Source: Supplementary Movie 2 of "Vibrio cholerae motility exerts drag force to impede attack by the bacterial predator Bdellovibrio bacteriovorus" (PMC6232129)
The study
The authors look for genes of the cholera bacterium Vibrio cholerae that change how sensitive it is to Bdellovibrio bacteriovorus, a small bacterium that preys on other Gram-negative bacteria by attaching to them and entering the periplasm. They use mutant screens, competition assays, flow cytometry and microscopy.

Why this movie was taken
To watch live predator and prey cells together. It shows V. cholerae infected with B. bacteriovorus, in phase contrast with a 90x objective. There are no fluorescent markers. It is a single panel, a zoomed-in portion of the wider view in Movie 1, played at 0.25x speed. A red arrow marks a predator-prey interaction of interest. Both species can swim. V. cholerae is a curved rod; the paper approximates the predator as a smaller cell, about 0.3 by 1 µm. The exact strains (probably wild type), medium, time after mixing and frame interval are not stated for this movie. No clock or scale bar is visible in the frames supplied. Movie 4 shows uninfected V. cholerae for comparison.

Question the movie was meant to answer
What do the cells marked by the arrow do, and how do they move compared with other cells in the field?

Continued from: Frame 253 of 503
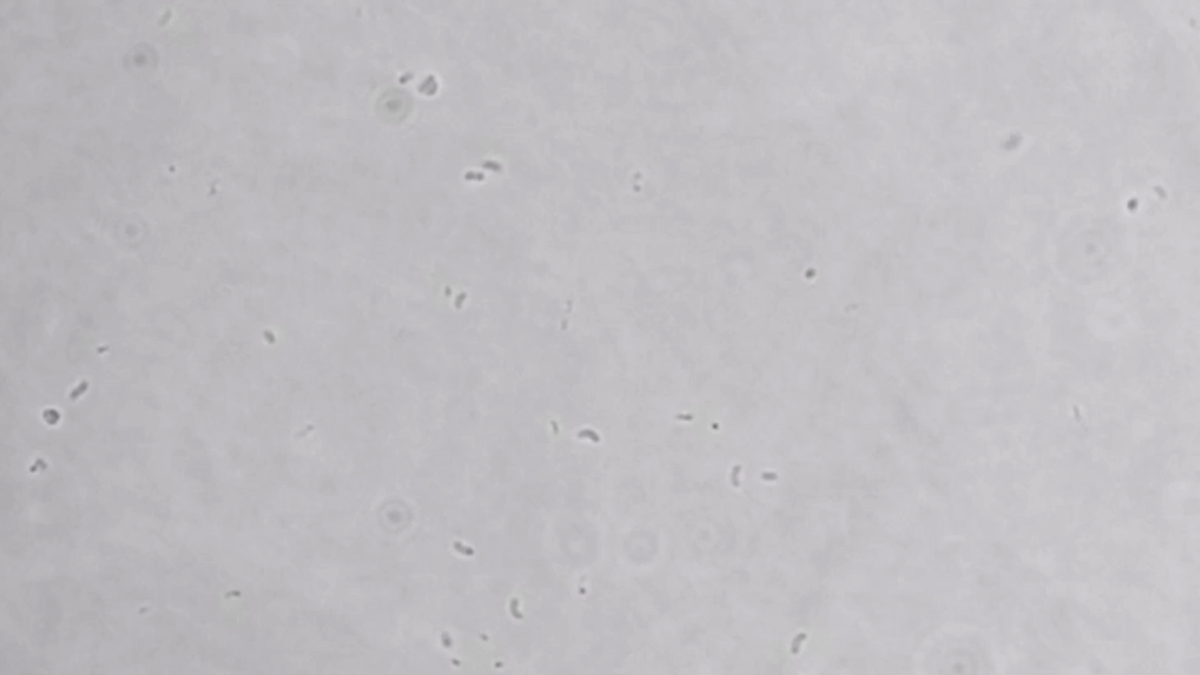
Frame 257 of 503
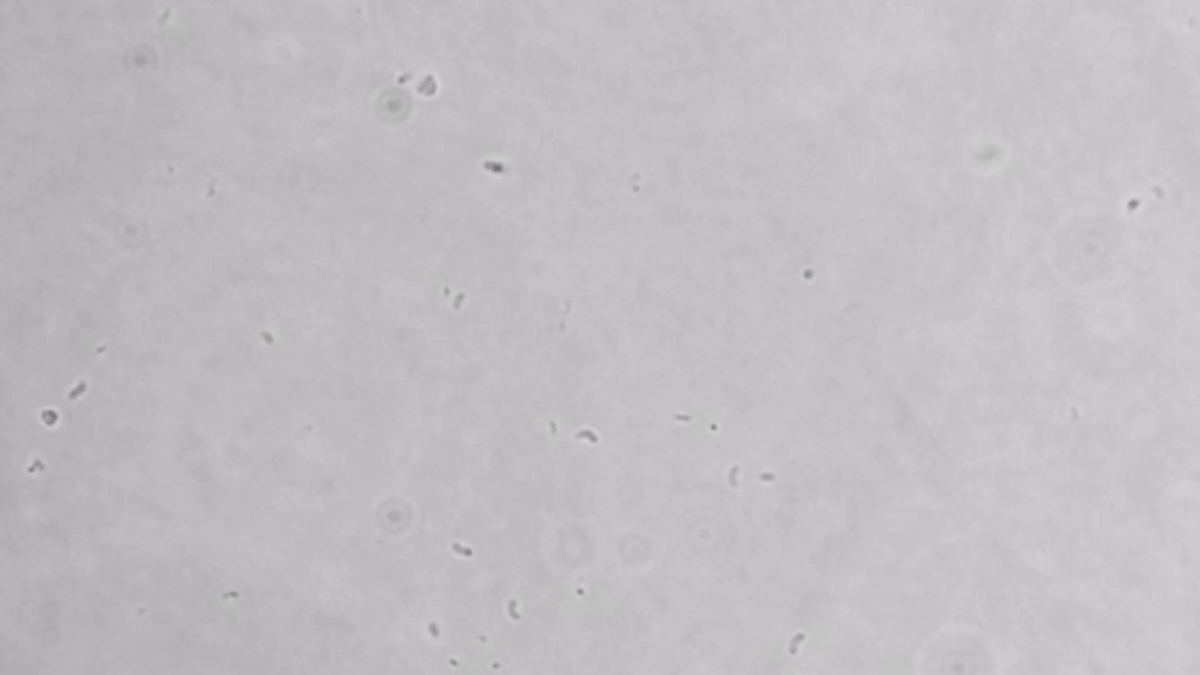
The marked body has now swum onto the vibrio it had drawn alongside. It advances about one body length, and the two outlines merge into one short, dark body. Two rigid cells cannot share the same space, so one is probably passing over the other at a slightly different depth. The added darkness fits two stacked cells, since phase contrast deepens with thickness, and it argues against one having simply left. The marked body's lobes can no longer be told apart, so attachment is untested until the pair separates or moves off as one. This is too quick and too ambiguous to call bdelloplast rounding.

The separate curved rod moves on about a body length and fades into a haloed blur, supporting the reading that it is leaving the focal plane. The short third cell also shifts by nearly its own length, so it too is swimming. The other cells stay in place.

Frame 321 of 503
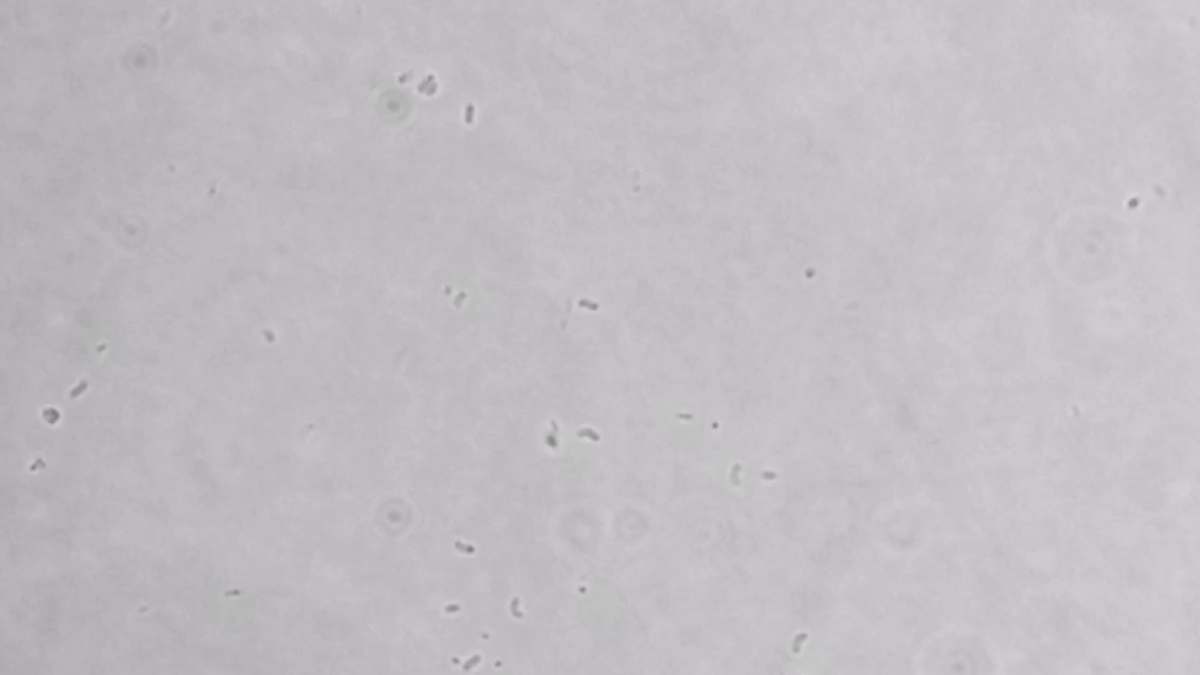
The pair separates, so the last overlap was a crossing or brief touch without lasting attachment. The marked body comes out the far side on the heading it went in with, still two-lobed and bent, so a swap with the smooth curved vibrio is unlikely. It swims about fifteen body lengths, now curving clockwise again as before its first reversal, turning crosswise, upright, diagonal and compact, then slows as it passes over or against a small faint rod. Its lobes are unclear there, so a new attachment cannot be judged.

The vibrio left behind is first shifted back about one body length as the swimmer leaves, then stays put, and only much later turns upright and moves about two body lengths alone, so it was motile but idle.

The rod I thought was leaving focus returns to it, bent and two-lobed, after covering appreciably more ground than the marked body. A two-lobed outline with changing angles is therefore not unique to the marked cell, which weakens shape alone as evidence for a carried predator. The third cell swims most of a clockwise circle, as glass-induced circling predicts.

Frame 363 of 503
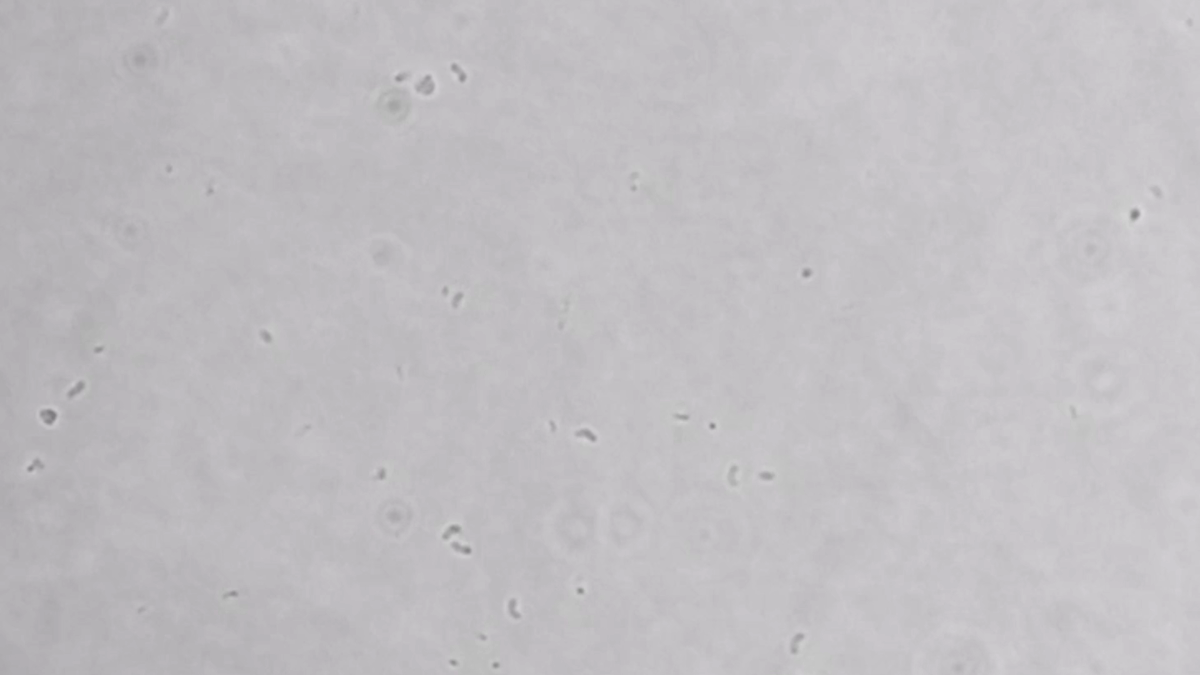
The marked body swims off from the small faint rod, which stays behind, so that meeting made no lasting attachment. Over seven to eight body lengths it first moves quickly, slows to less than half that pace, then reopens as two joined lobes, runs into a stationary vibrio, crosses or slides along it, and ends bent against its other side. The stationary cell keeps its place and angle. It is probably held to the glass, and close contact alone cannot show that it is being preyed upon.

The smaller third cell covers a similar distance on an arc that also bends clockwise, so the marked body's curved path is not distinctive. The other two-lobed rod dims into a blur that keeps travelling, so it has left the focal plane while still swimming. The idle vibrio that was overlapped earlier swims on nearly two body lengths and comes to rest close beside the rounded body, where it then turns with little travel.

Near the field's edge, a curved vibrio swims out from between small stationary dots and leaves; the dots stay put, so none was attached to it.

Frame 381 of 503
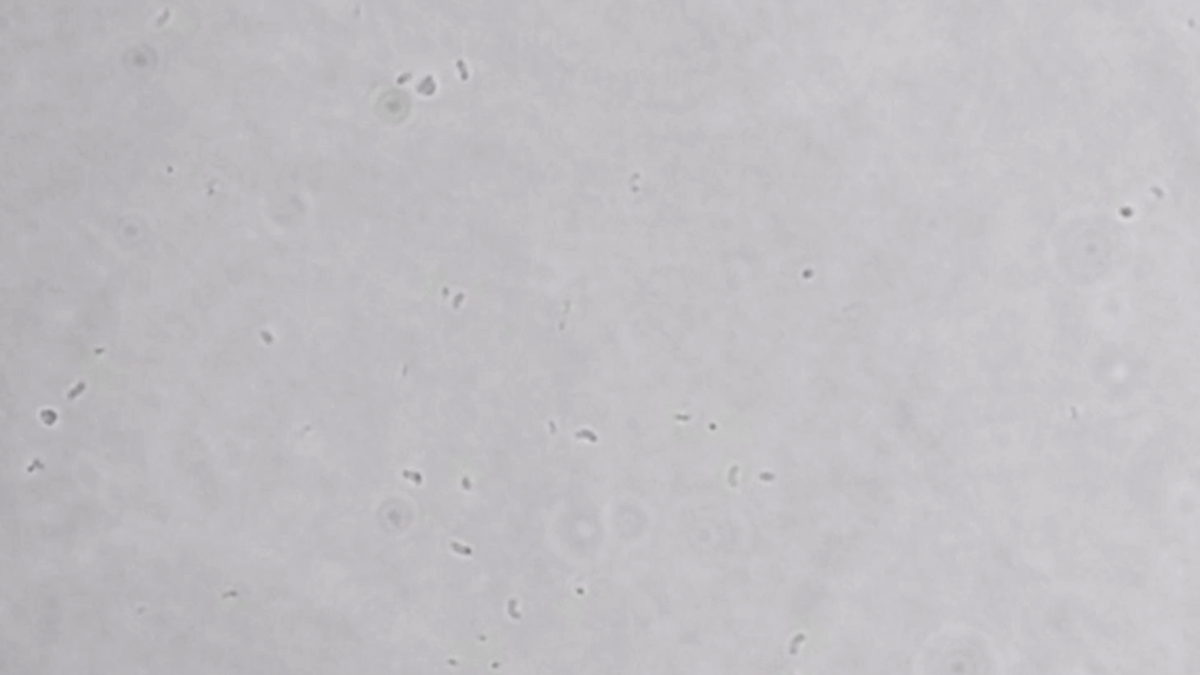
The marked body, probably, has broken contact with the stationary vibrio and swum off, so this meeting also made no lasting attachment. The vibrio keeps its place and angle, which supports its being held to the glass. The marked body travels about four body lengths, moving away sideways, then curving round while slowing. Its two lobes collapse briefly to a compact shape, then reopen upright and swing to the opposite diagonal. For much of the way its axis lies across its path, as poorly aligned thrust from a carried predator would produce, though rolling or surface drag on a lone dividing vibrio could also do so.

The smaller rod swims about a third farther, arcs in the same sense and passes without touching. Its speed fits a free predator or unloaded prey, and the shared bend again suggests that the glass steers both. An out-of-focus ring, probably the two-lobed rod lost earlier, keeps travelling steadily, so it is still swimming at another depth.

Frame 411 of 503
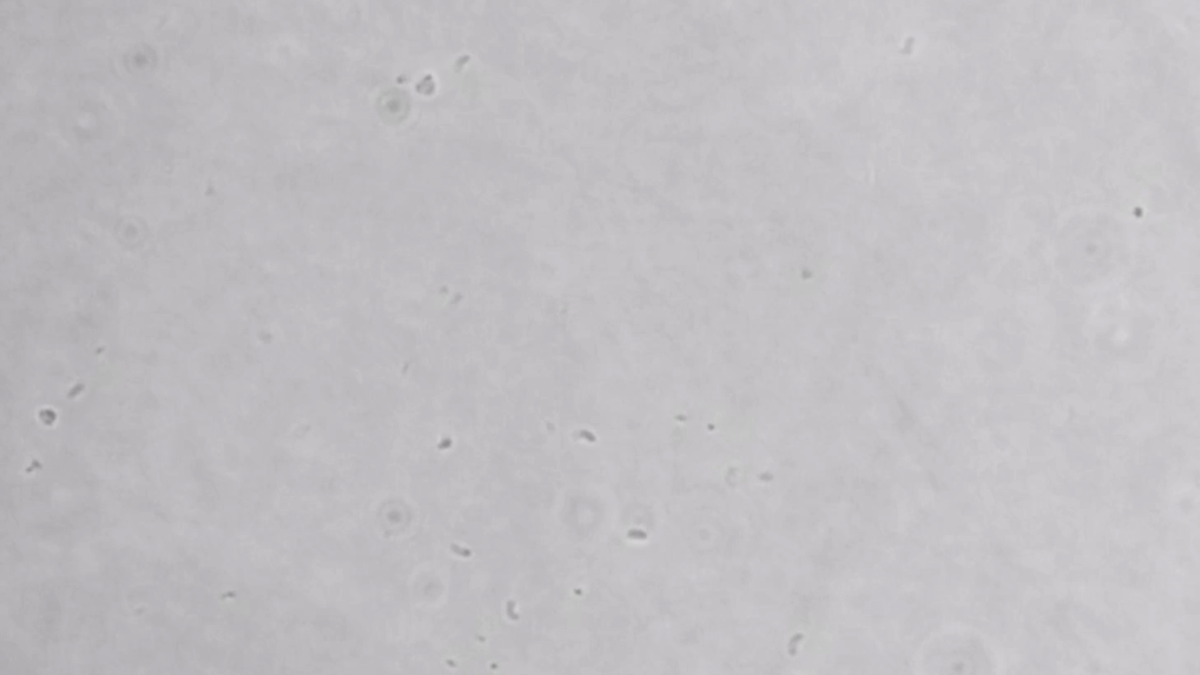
The marked body, probably, is still propelled, but most of that motion now goes into turning: it travels only about two to three body lengths. Its outline changes from two lobes to an upright crescent, a compact shape, a bent arch, a level rod and finally a compact diagonal body, meeting no other cell. Contact or flow therefore cannot explain this turning. Misaligned thrust from a carried predator would, as would a curved vibrio rolling with weak thrust near the glass; the clean crescent shows no distinct second cell.

A rod entering the field swims roughly ten body lengths meanwhile, briefly overlapping a curved vibrio that stays put, then surging ahead. It also reorients, so slow progress distinguishes the marked body better than turning does.

The smaller rod passes onto and off the stationary vibrio without attaching, then blurs into a nearly motionless ring, having left the focal plane. The once-idle vibrio that settled beside the rounded body straightens upright, shifts about half a body length and pivots late.

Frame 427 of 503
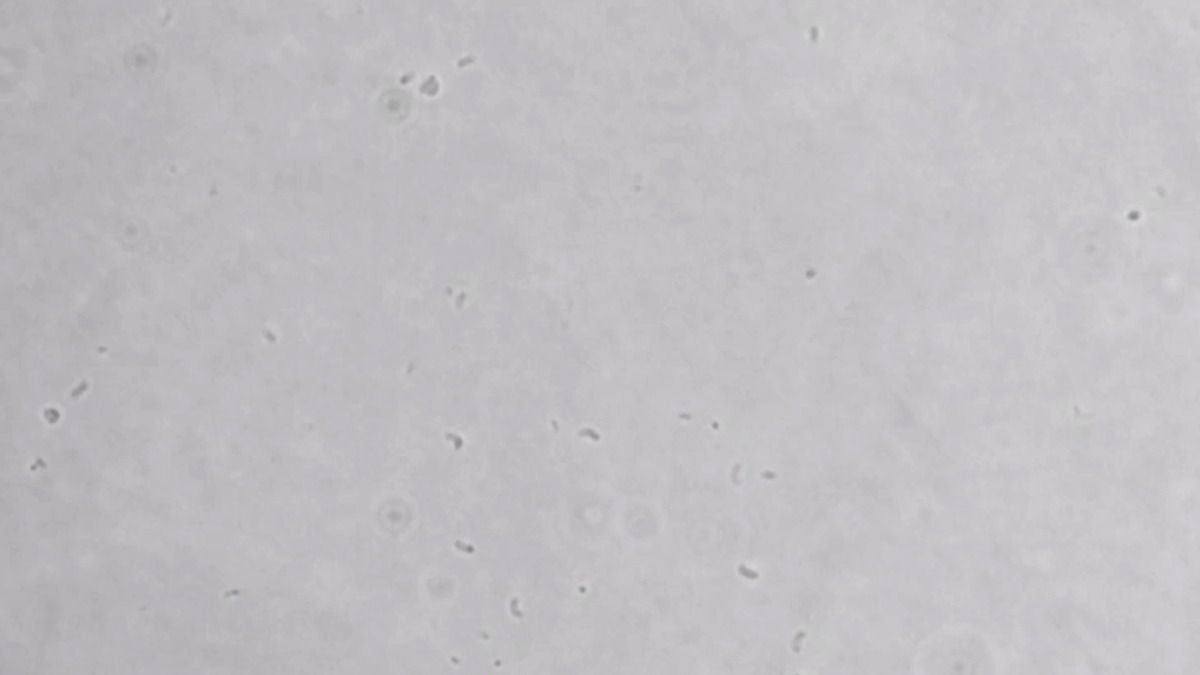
The marked body, probably, now spends nearly all its visible motion on turning. It opens from a compact diagonal shape to an upright, then arched, two-lobed outline, while shifting less than half a body length. With no other cell pushing it, poorly aligned thrust from a carried predator could do this, as could a curved vibrio rolling against or held by the glass. The reopened lobes argue against bdelloplast rounding.

Two other swimmers show that net progress is still possible in this fluid. The rod that entered recently covers roughly six body lengths on a gently bending path, swinging from level to steeply diagonal and partly back. A second rod, toward the opposite side of the field, travels about five while turning from upright through level to upright again. Reorientation is therefore common to all three; weak progress distinguishes the marked body here.

The vibrio near the rounded body pivots again almost in place over this interval.

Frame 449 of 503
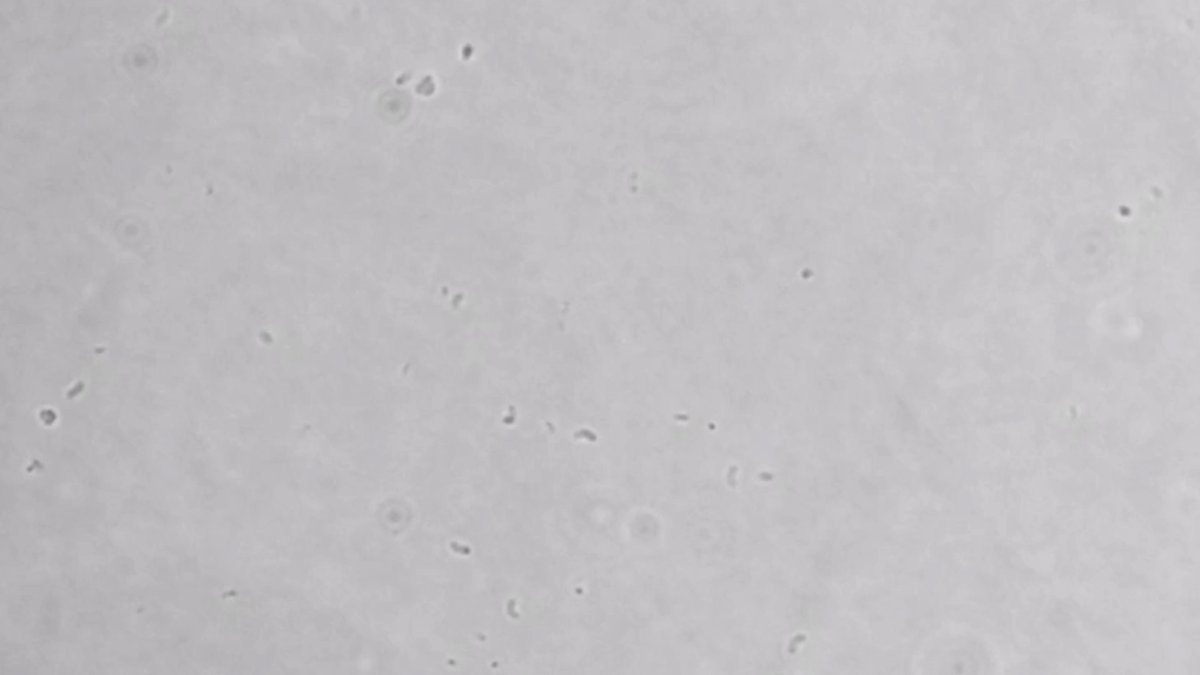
The marked body, probably, has regained forward progress while still turning, so its near-stall was not lasting attachment to the glass. It travels three to four body lengths on an arc that again bends clockwise, starting slowly and slowing again beside a faint short rod it has not clearly touched. Its axis passes from arched through diagonal and level to upright, tilts diagonally, then returns to upright. One lobe now repeatedly looks darker and broader than the other. Joined, unequal parts fit a vibrio carrying a smaller predator, though a bent vibrio tilted partly end-on would look similar.

A faster rod swims up to a curved vibrio near the field's edge and briefly overlaps or abuts it, then leaves the field. The vibrio keeps its place and shape, so no lasting attachment is evident. The vibrio near the rounded body creeps about half a body length away from it, swings upright, then becomes a compact dark spot, as expected for a cell pivoting end-on. That change is too brief to read as bdelloplast rounding, and the creeping means it is not firmly anchored.

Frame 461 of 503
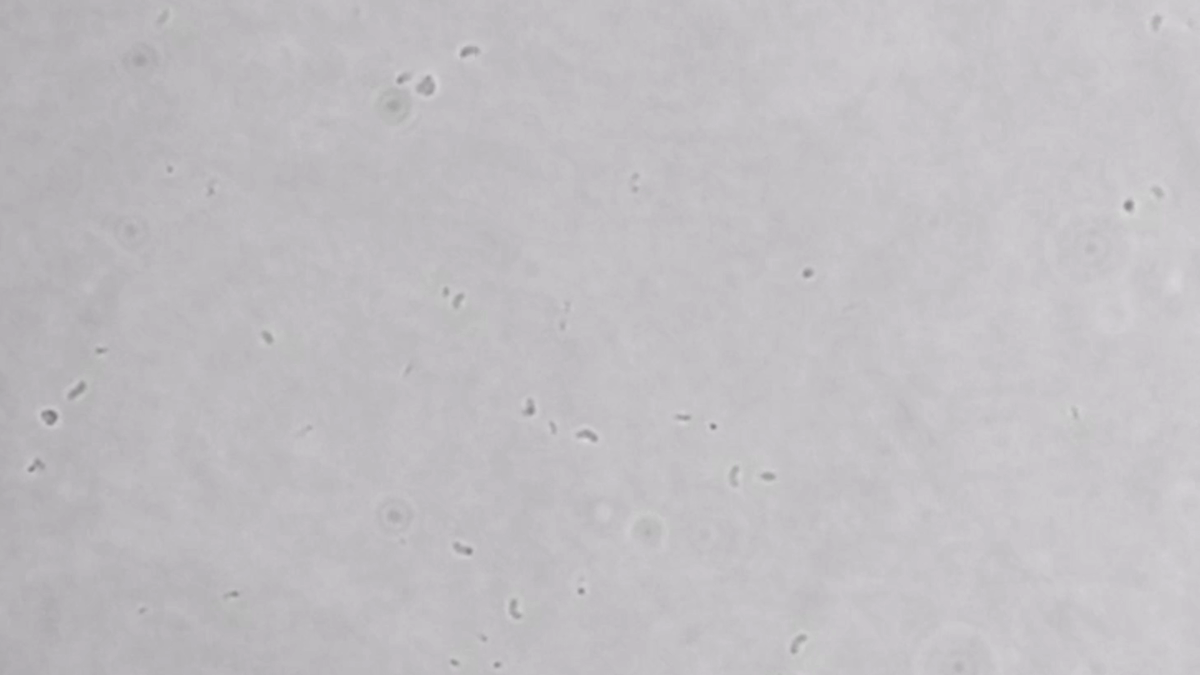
The marked body, probably, is still propelled as one unit, but it spends most of this interval almost stalled. It shifts only slightly at first, then makes most of its roughly one-body-length advance at the end. It moves almost sideways toward the faint short rod and ends close to it without clear contact. Its axis stays near upright, across its path, with the broader, darker lobe still at the same end. That persistence makes a momentary tilt somewhat less likely and fits joined, unequal cells, although a steadily tilted vibrio remains possible. Sideways travel again suggests misaligned thrust.

The vibrio near the rounded body stays compact for most of the interval, then reopens as an arched rod in place. This supports end-on pivoting and rules out stable bdelloplast rounding there.

A bent swimmer enters near the field's edge, and an out-of-focus bright body travels, probably swimming at another depth. Other cells stay in place.

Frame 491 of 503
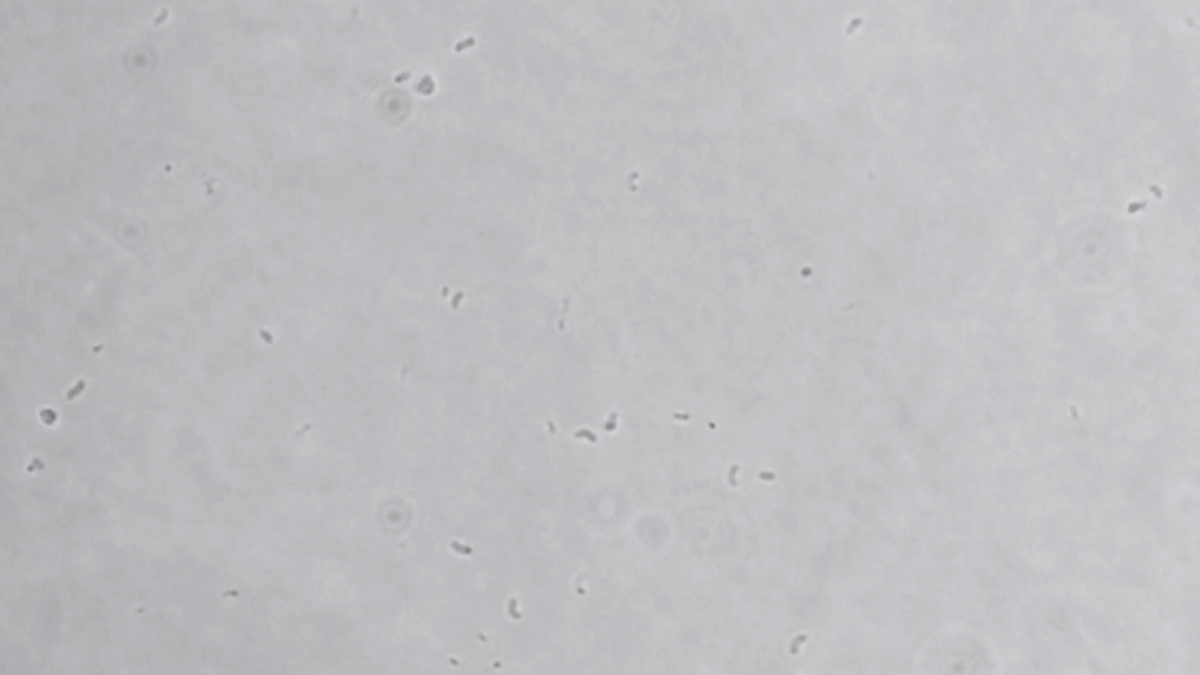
The marked body, probably, regains thrust, swims past the faint short rod and a curved vibrio, and then stalls beside that vibrio's far end. It covers about four body lengths, with the fastest stretch just beyond the rod, alongside the vibrio, before it stops within two exposures. Neither neighbour is displaced, so the faint rod was not captured. At the stall a narrow gap seems to remain. Another swimmer keeps advancing meanwhile, so the pause is real and not just repeated playback frames; contact with the glass, weak thrust or a loose touch could each explain it.

The body's axis swings from upright through arched to opposite diagonals. Its lobes look more alike mid-passage, then one again becomes darker and rounder. That weakens my inference that the asymmetry persists, though a vibrio carrying a predator still fits.

A compact cell near the field's edge opens into a short rod in place, so it was probably end-on, not a bdelloplast. The vibrio near the rounded body straightens from arched to diagonal, probably by rolling.

